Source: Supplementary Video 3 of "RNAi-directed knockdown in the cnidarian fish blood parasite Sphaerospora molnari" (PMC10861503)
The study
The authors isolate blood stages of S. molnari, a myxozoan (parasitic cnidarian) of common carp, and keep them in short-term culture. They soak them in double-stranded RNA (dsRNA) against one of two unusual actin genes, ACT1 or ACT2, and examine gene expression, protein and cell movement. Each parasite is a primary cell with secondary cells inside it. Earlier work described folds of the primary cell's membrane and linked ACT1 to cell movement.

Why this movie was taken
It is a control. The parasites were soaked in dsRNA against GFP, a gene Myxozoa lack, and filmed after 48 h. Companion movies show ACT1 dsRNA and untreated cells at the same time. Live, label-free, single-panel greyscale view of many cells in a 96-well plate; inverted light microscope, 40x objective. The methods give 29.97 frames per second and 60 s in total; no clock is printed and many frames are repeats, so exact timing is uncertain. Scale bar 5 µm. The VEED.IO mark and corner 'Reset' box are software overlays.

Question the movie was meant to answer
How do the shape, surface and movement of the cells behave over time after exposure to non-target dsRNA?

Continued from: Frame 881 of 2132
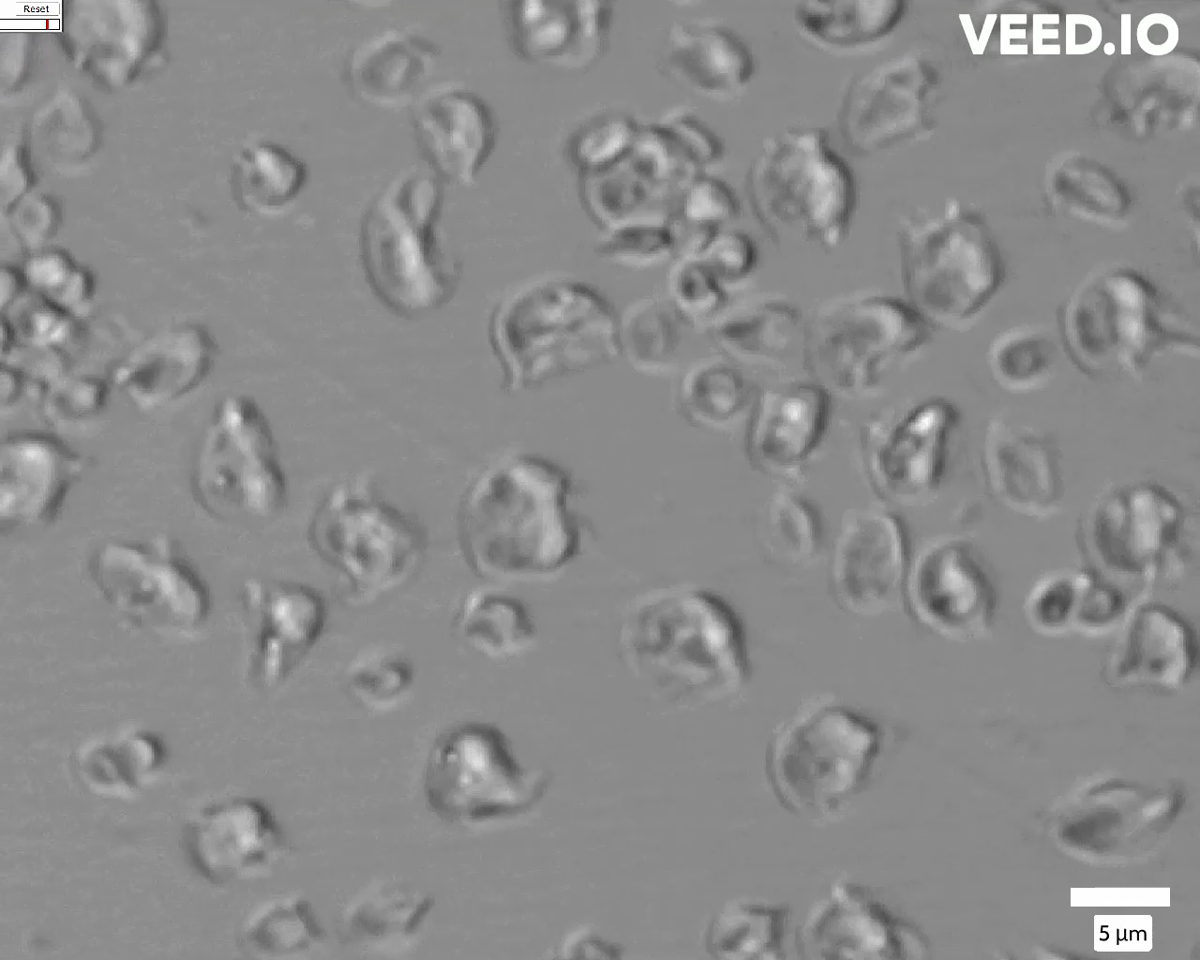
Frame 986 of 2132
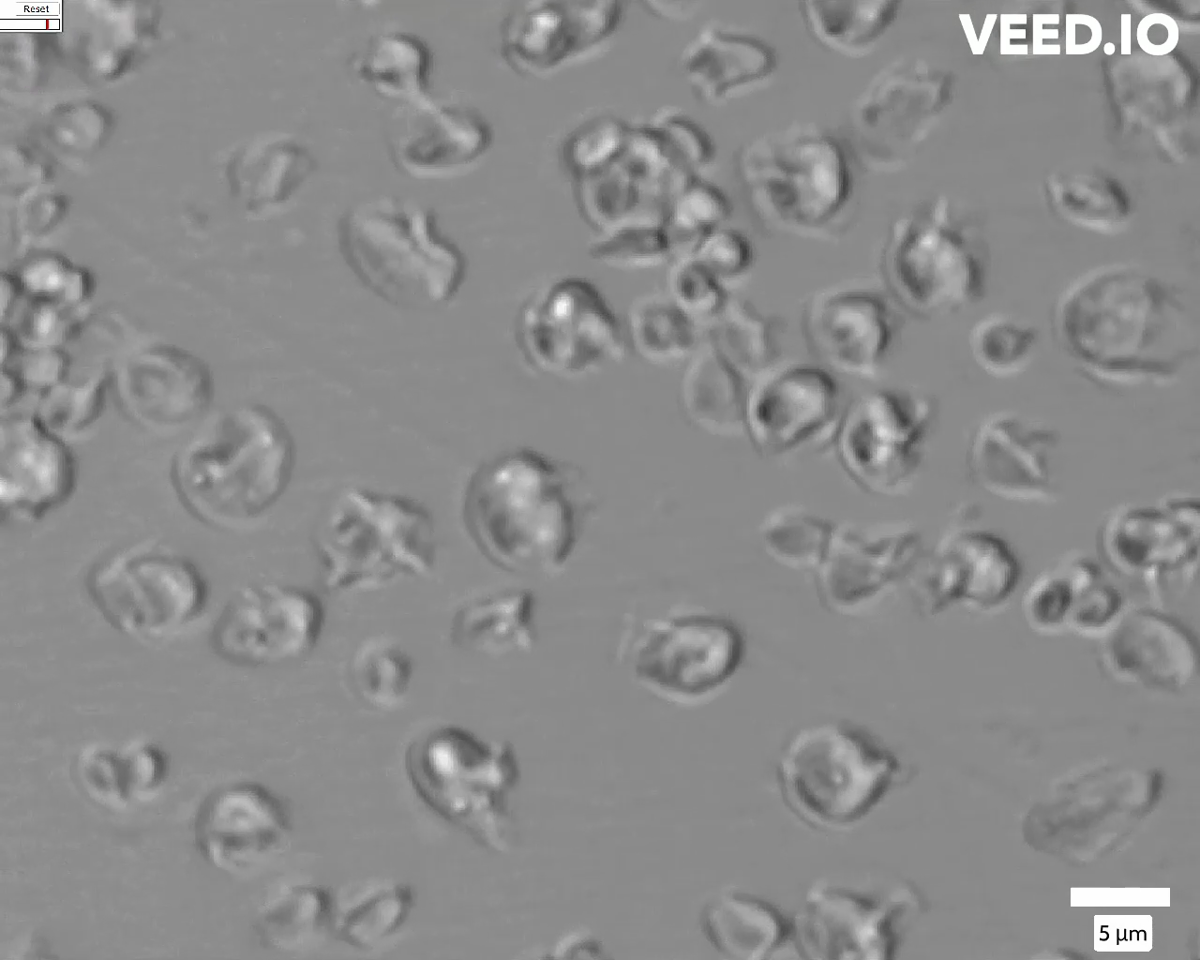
The parasites keep alternating between spread and compact forms, and the large tail seen last time proves as reversible as the small spikes. The cell right of the lone round cell withdraws that tail, rounds up and becomes a broad, pale disc, while a conical cell toward the far clump opens into a smooth, round one. The helmet-shaped cell below the central clump goes the other way, crumpling into a compact body. Such opposite changes argue against a shared osmotic swelling and fit local shifts between actin-driven spreading and cortical contraction.

The large cell in mid-field gathers its skirt into winged, crescent and spiked forms, then broadens again. From the crescent onward, its smooth dome stays opposite the folds for a few seconds, which may be short-lived polarity, though the dome lies on the rim that the oblique contrast darkens in every cell.

Above and left of the central clump, tails twice span the gap between neighbours. First the lower cell's tail reaches up to the next cell and is withdrawn within about a second; then that upper cell draws out a tail of its own to a third cell, leaving the two apparently bridged. This is probably contact or overlap, not division, since they were separate beforehand. The lone round cell now shows a slight point, so it may not be wholly inert.

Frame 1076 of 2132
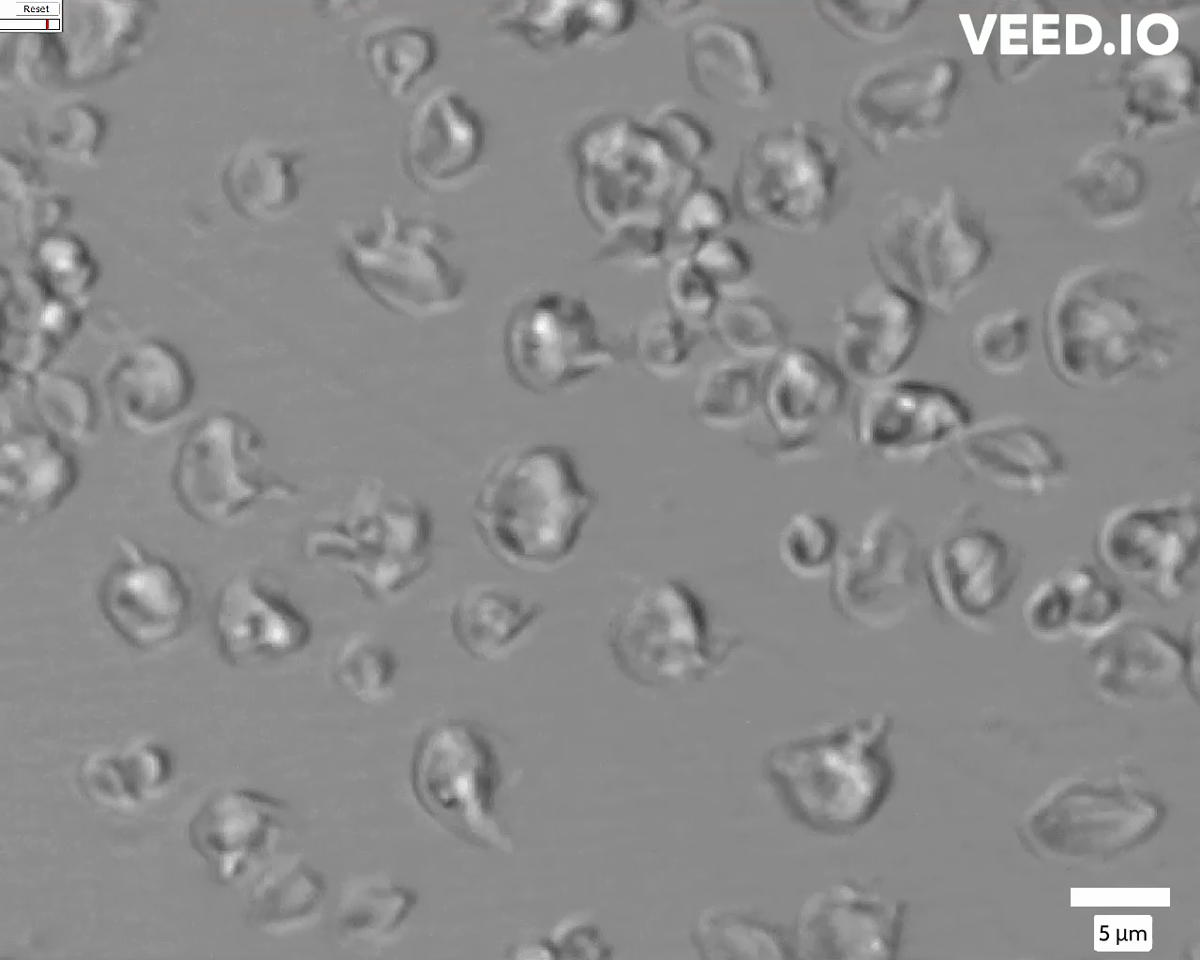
The parasites seem to keep a preferred site for protrusion even after a fold has gone. The cell left of the domed cell near the scale bar gathers several arms into one tail, smooths to an oval, then regrows a tail on about the same side. The dense cell below and left of the central clump likewise swaps a tail for a fringe and then a spike, all opposite its smooth dome. Some cortical organisation, perhaps a lasting site of actin assembly, may outlive each fold, although a tail turning out of view could look similar.

The apparent bridge above and left of the clump parts early, and both cells remain whole. The lower one raises another knobbed tail toward its neighbour, then retracts it without rejoining, which supports brief contact or overlap rather than division. Beyond the clump, a small pale lens-shaped cell becomes a dense, round body, by contracting or tumbling. The two- and three-lobed groups hardly change, so the medium is not driving these movements.

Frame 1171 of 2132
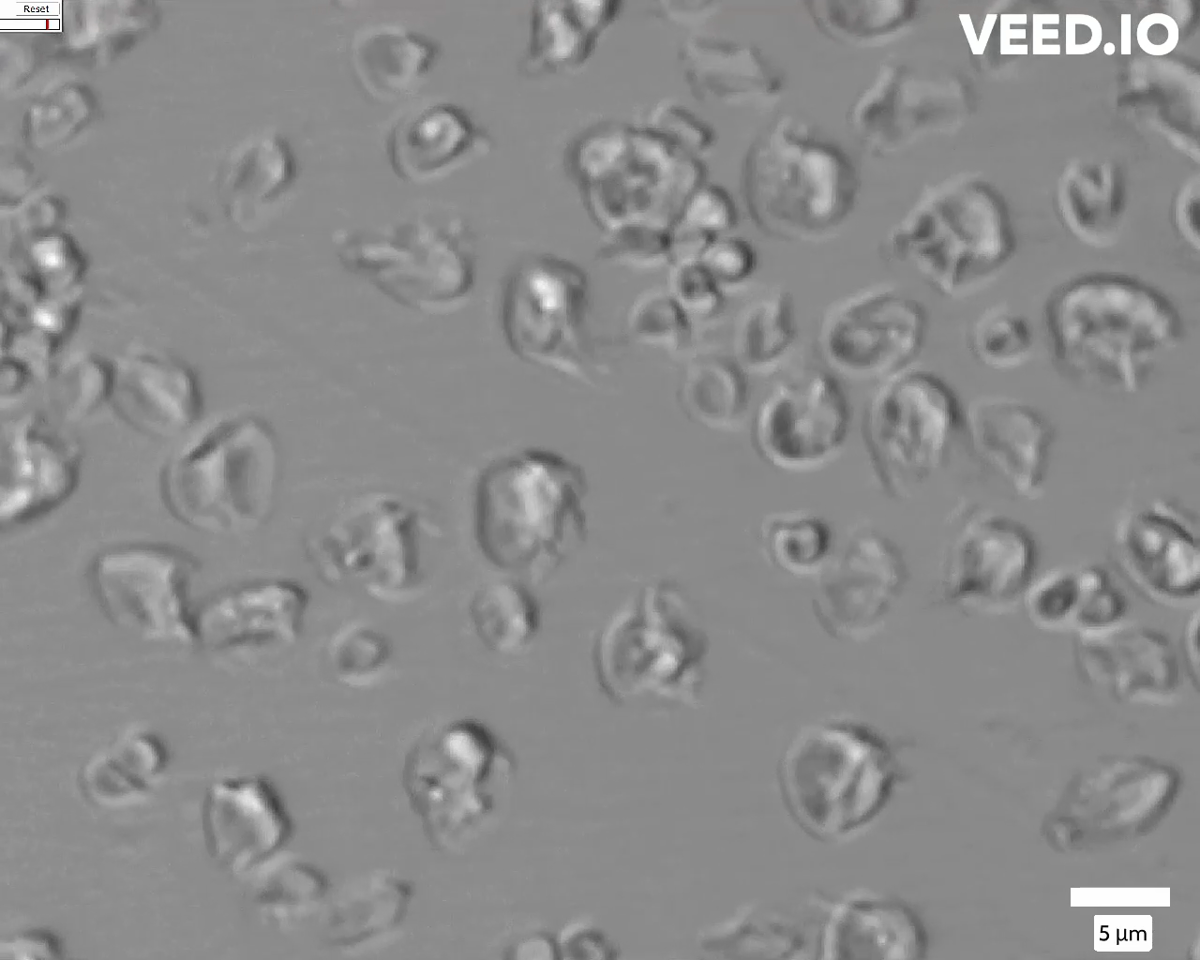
The parasites keep up rapid cycles of contraction and spreading, and one cell completes more than a full cycle here. Beside the clump, the dense cell spreads broadly, contracts with a trailing tail, rounds up, contracts again, then regrows a tail on about the same side. At the nominal frame rate this takes a few seconds, fast enough that local actin turnover and cortical contraction are more likely than new protein synthesis. The repeated site supports a polarity that lasts at least seconds.

Below and to the left, a cell curls into a thin crescent, then opens into a disc with a straight ridge. Above the scale bar, the large skirted cell gathers its folds beneath a dome, while the long-tailed cell in the lower field holds its hook for about half the interval before drawing it in. That makes nearly two seconds, longer than the 0.5–1 s reported for folds in earlier work (PMC5159882), so a tail may be a more stable form than a single fold.

The lone round cell carries a small knob on one side for about half the interval, then loses it. Its body otherwise stays as steady as the lobed groups and the clump's core, so it still argues against flow as the cause of its neighbours' movement.

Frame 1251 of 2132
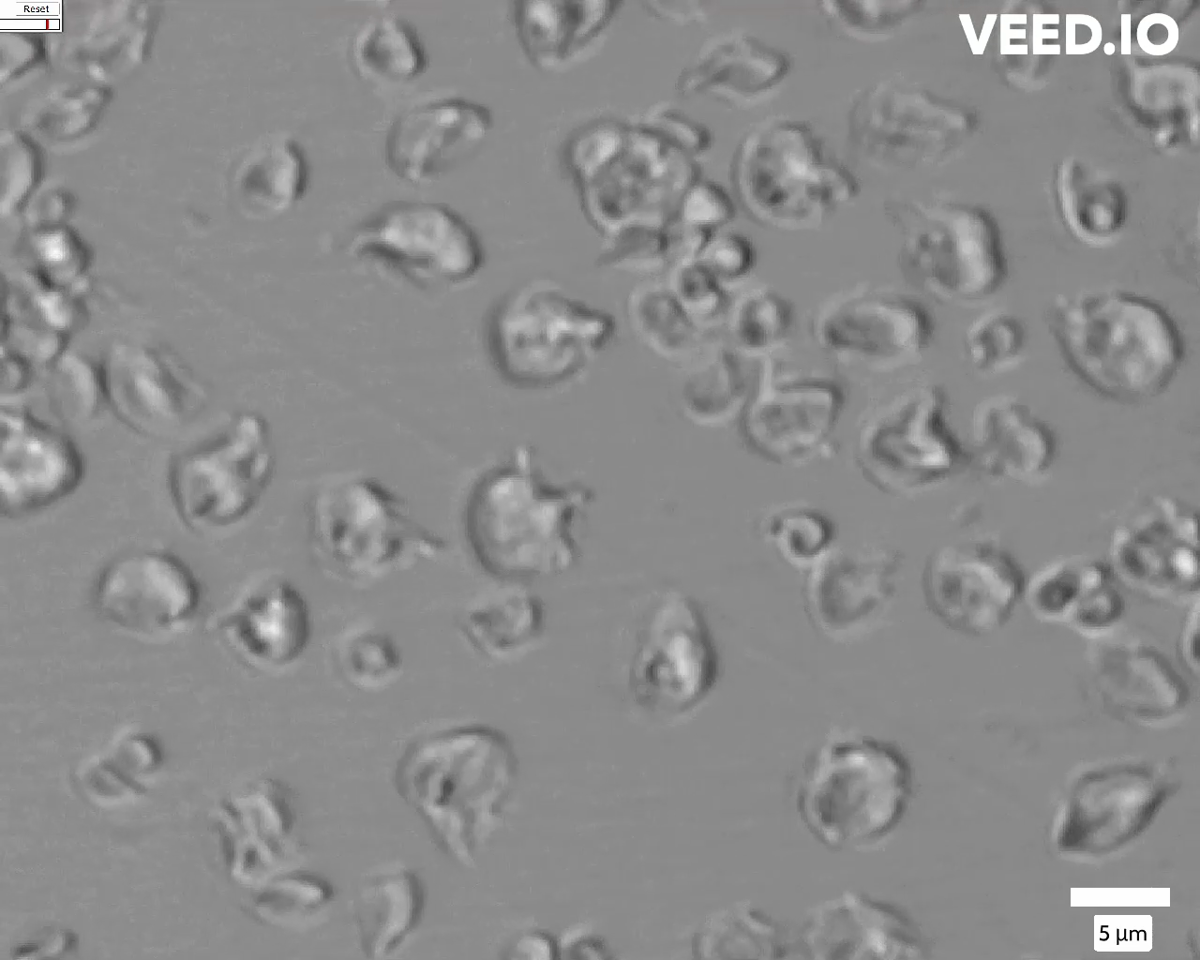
The parasites keep gathering, withdrawing and re-forming folds, and one large cell runs the whole sequence. Right of the clump, near the field's edge, a domed cell with a fringe of folds beneath it narrows the fringe to one tail, withdraws it and broadens into a nearly smooth oval. Actin assembly probably becomes focused at one site, then falls as the cortex relaxes.

A neighbour nearer the clump keeps its smooth dome on one side while fingers, a point and then a faint flap succeed one another opposite. The long-tailed cell in the lower field also opens into a disc, then tapers again on the same side, while small dark internal spots remain on the other flank. Those spots are a landmark: the cell has not rolled over, so its folds really do reappear in about the same place, at least for these few seconds.

Among the crowded cells, one contracts into a dense, spiked body, then spreads into a three-pointed form touching its pale neighbour. Near the field's edge, a small cell draws a thin hook around itself. At about 3–4 µm it is the size of the parasite's two-celled blood stages (PMC8833907), and earlier work found the same movement in stages of every size (PMC5159882), so it is probably a small motile stage. The lone round cell shows no more than a notch beside a tiny knob. The lobed groups stay steady.

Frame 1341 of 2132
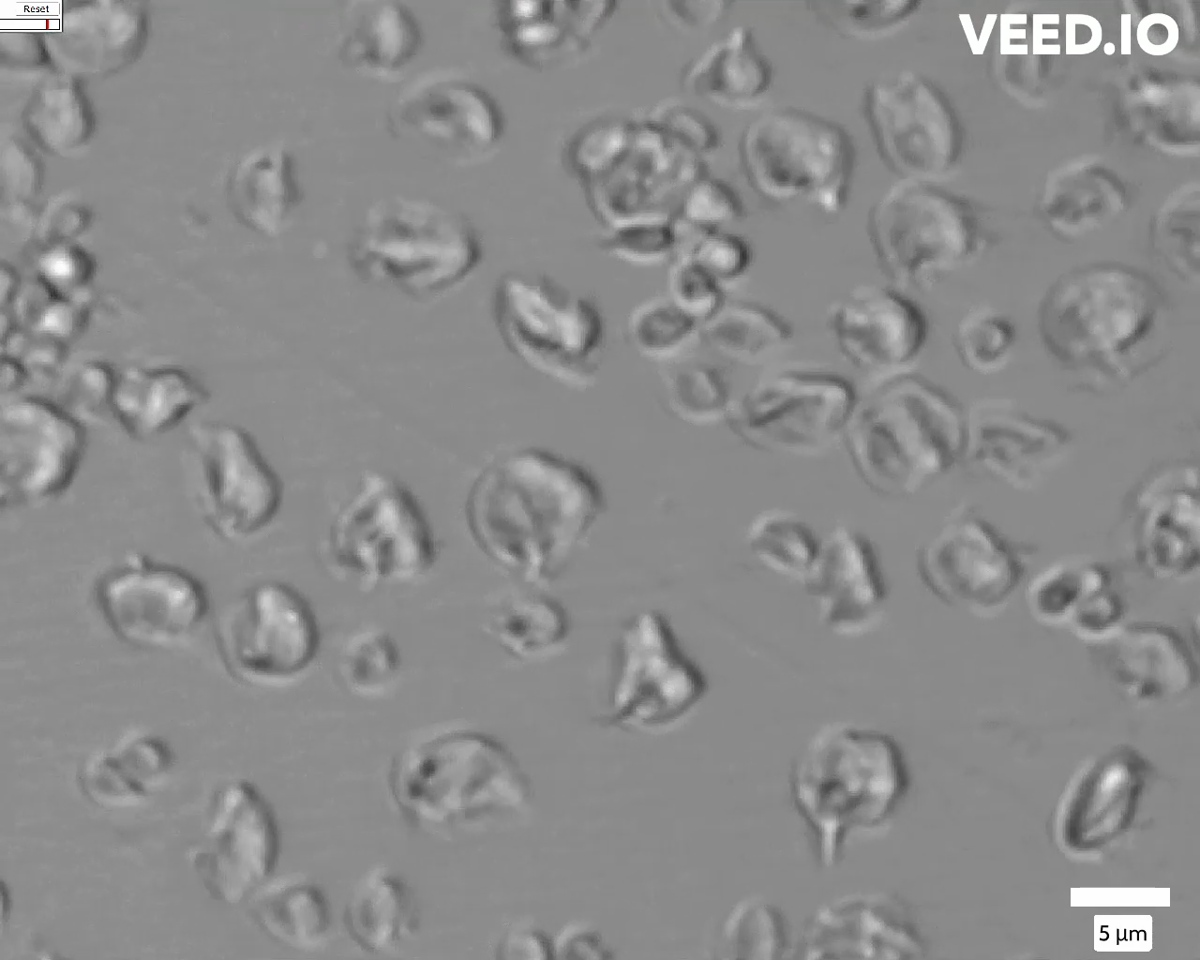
The parasites keep refolding their surfaces, and one large cell now links two kinds of protrusion. Near the field's edge, the broad cell beyond the clump raises a horn, then forms a straight ridge across its face that runs into a tail at the margin. It shortens the tail and spreads into a pale disc. That continuity strengthens the reading of short-lived ridges as primary-cell folds seen face-on rather than secondary cells. Actin assembly along the fold probably extends it past the margin.

The domed cell above the scale bar passes through a curved tail and several short arms before focusing on one straight tail, while the large mid-field cell withdraws its points, smooths, then regrows a short one elsewhere. Polarity can therefore be reset, unless rotation moved the site.

The hooked small cell beyond the clump becomes a lens whose long axis turns repeatedly, which fits tumbling as well as reshaping. The three-lobed group stays steady.

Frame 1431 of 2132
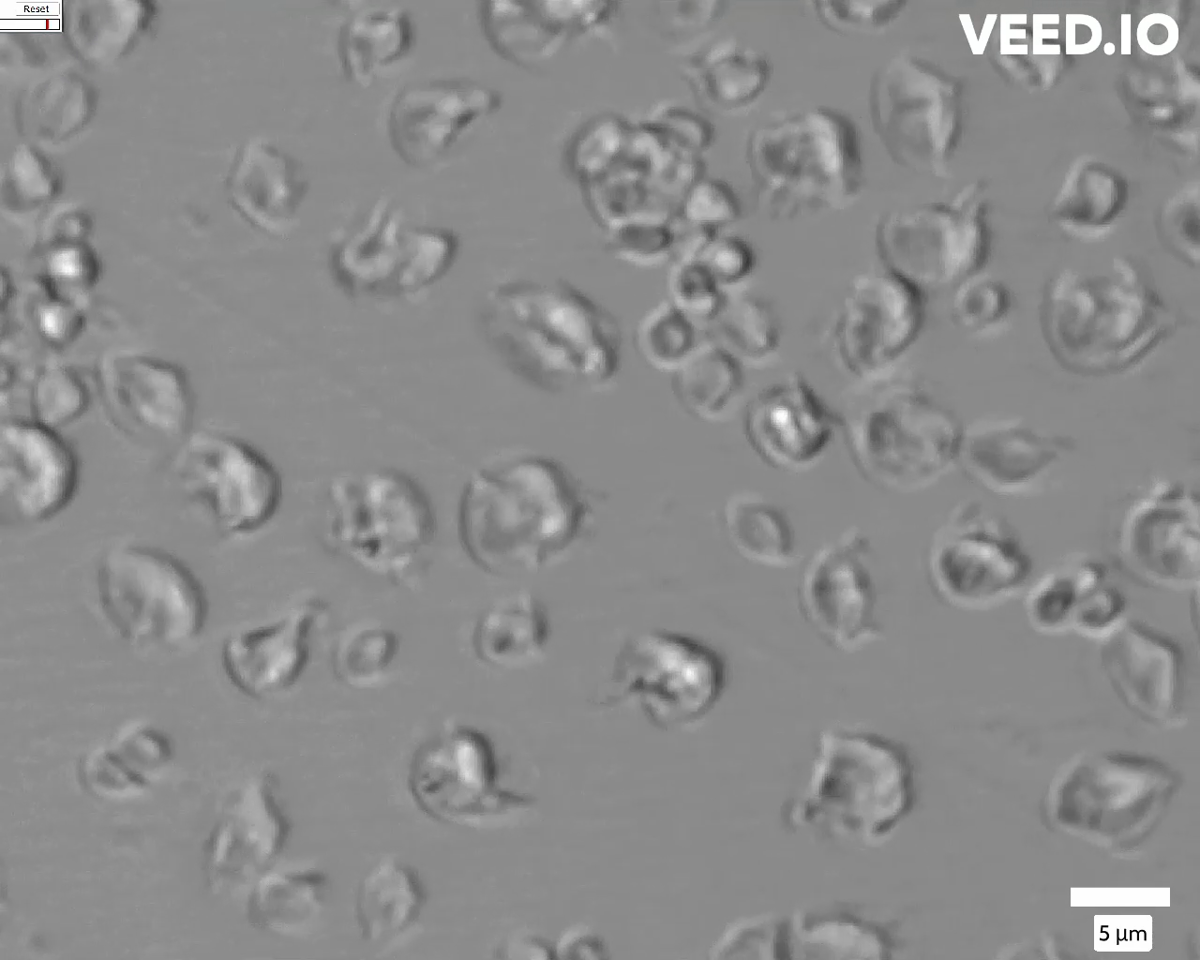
The parasites keep switching between spread and compact forms, and the change to the compact form can be abrupt. Among the crowded cells below the clump, one passes through ridged, pleated and skirted shapes, spreads into a pale oval, then shrinks within about half a second at the nominal rate into a small, dense, refractile body. Its neighbour stays broad and pale, apart from a brief point. Contraction of the cortex probably gathers the folds and thickens the cell, though tipping edge-on could add to the effect.

The domed cell above the scale bar withdraws its straight tail early and replaces it with several short arms, so actin assembly can disperse after being focused. In the lower mid-field, the large skirted cell does the reverse, contracting to a dome with one tail. The nearby cone rounds up, then fringes one side.

Beside the scale bar, a narrow lens broadens, by spreading or rolling face-on. The lobed groups remain steady.

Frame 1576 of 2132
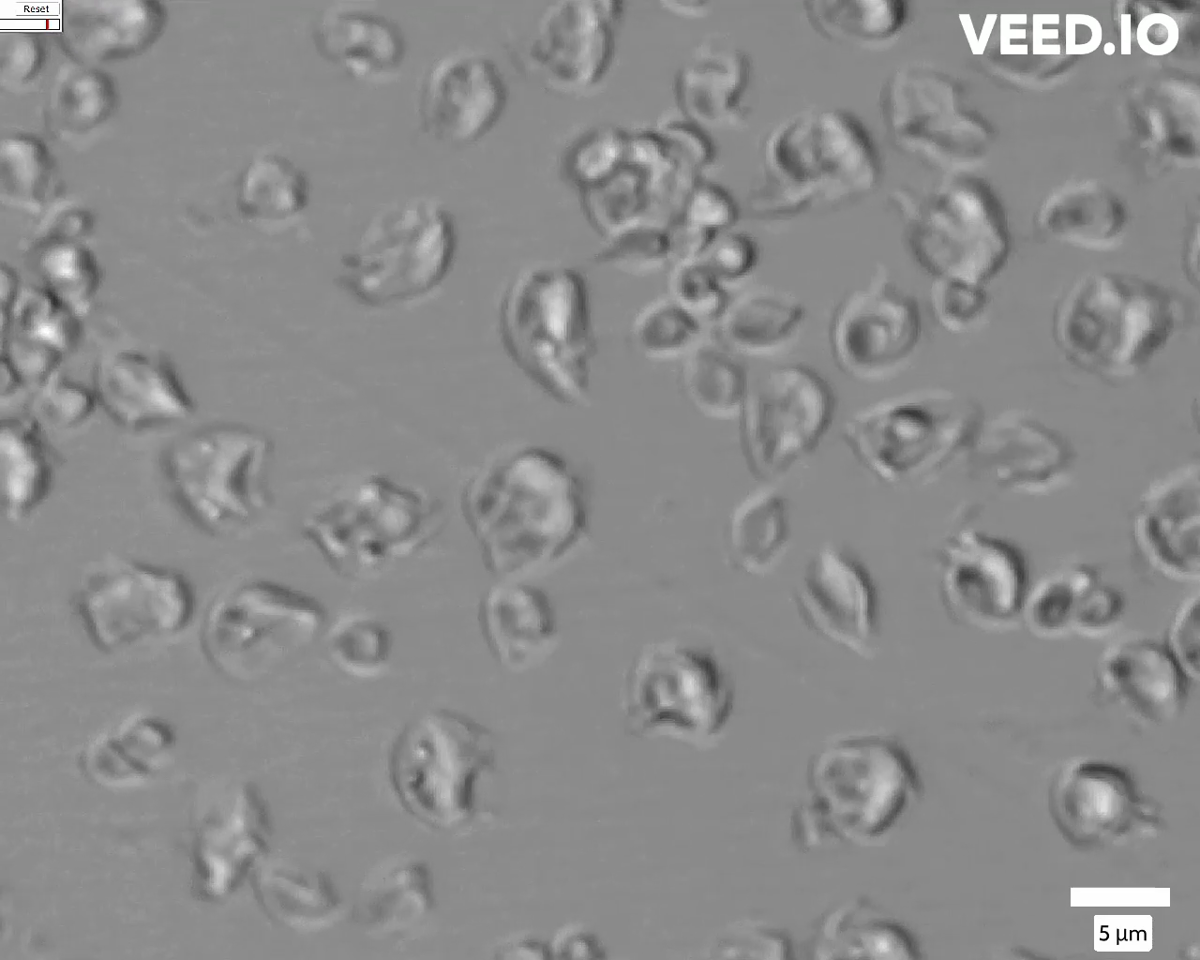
The parasites reverse compaction as quickly as they enter it. The dense, refractile cell below the clump reopens within about half a second at the nominal rate, so it was fully compact for only about a second in all; it spreads into a broad, pleated form, then smooths into a teardrop with one point. So its compaction was not the start of death; cortical tension probably relaxed and let gathered folds spread again, although tipping edge-on and back could look similar. The mid-field cell with the ragged flap runs a full cycle: it rounds into a smooth, dense body, flattens into a ridged sheet, then domes up with a fringe. Just above the scale bar, a broad cell narrows into a drop with one tail, then compacts with short arms.

Right of the clump, one cell keeps a rounded inner outline through several of its shape changes, a better candidate for a secondary cell than the short-lived ridges, though still unproven without a label. At the clump's edge, attached cells lengthen and form points, so clumping does not abolish motility. The lobed groups stay steady.

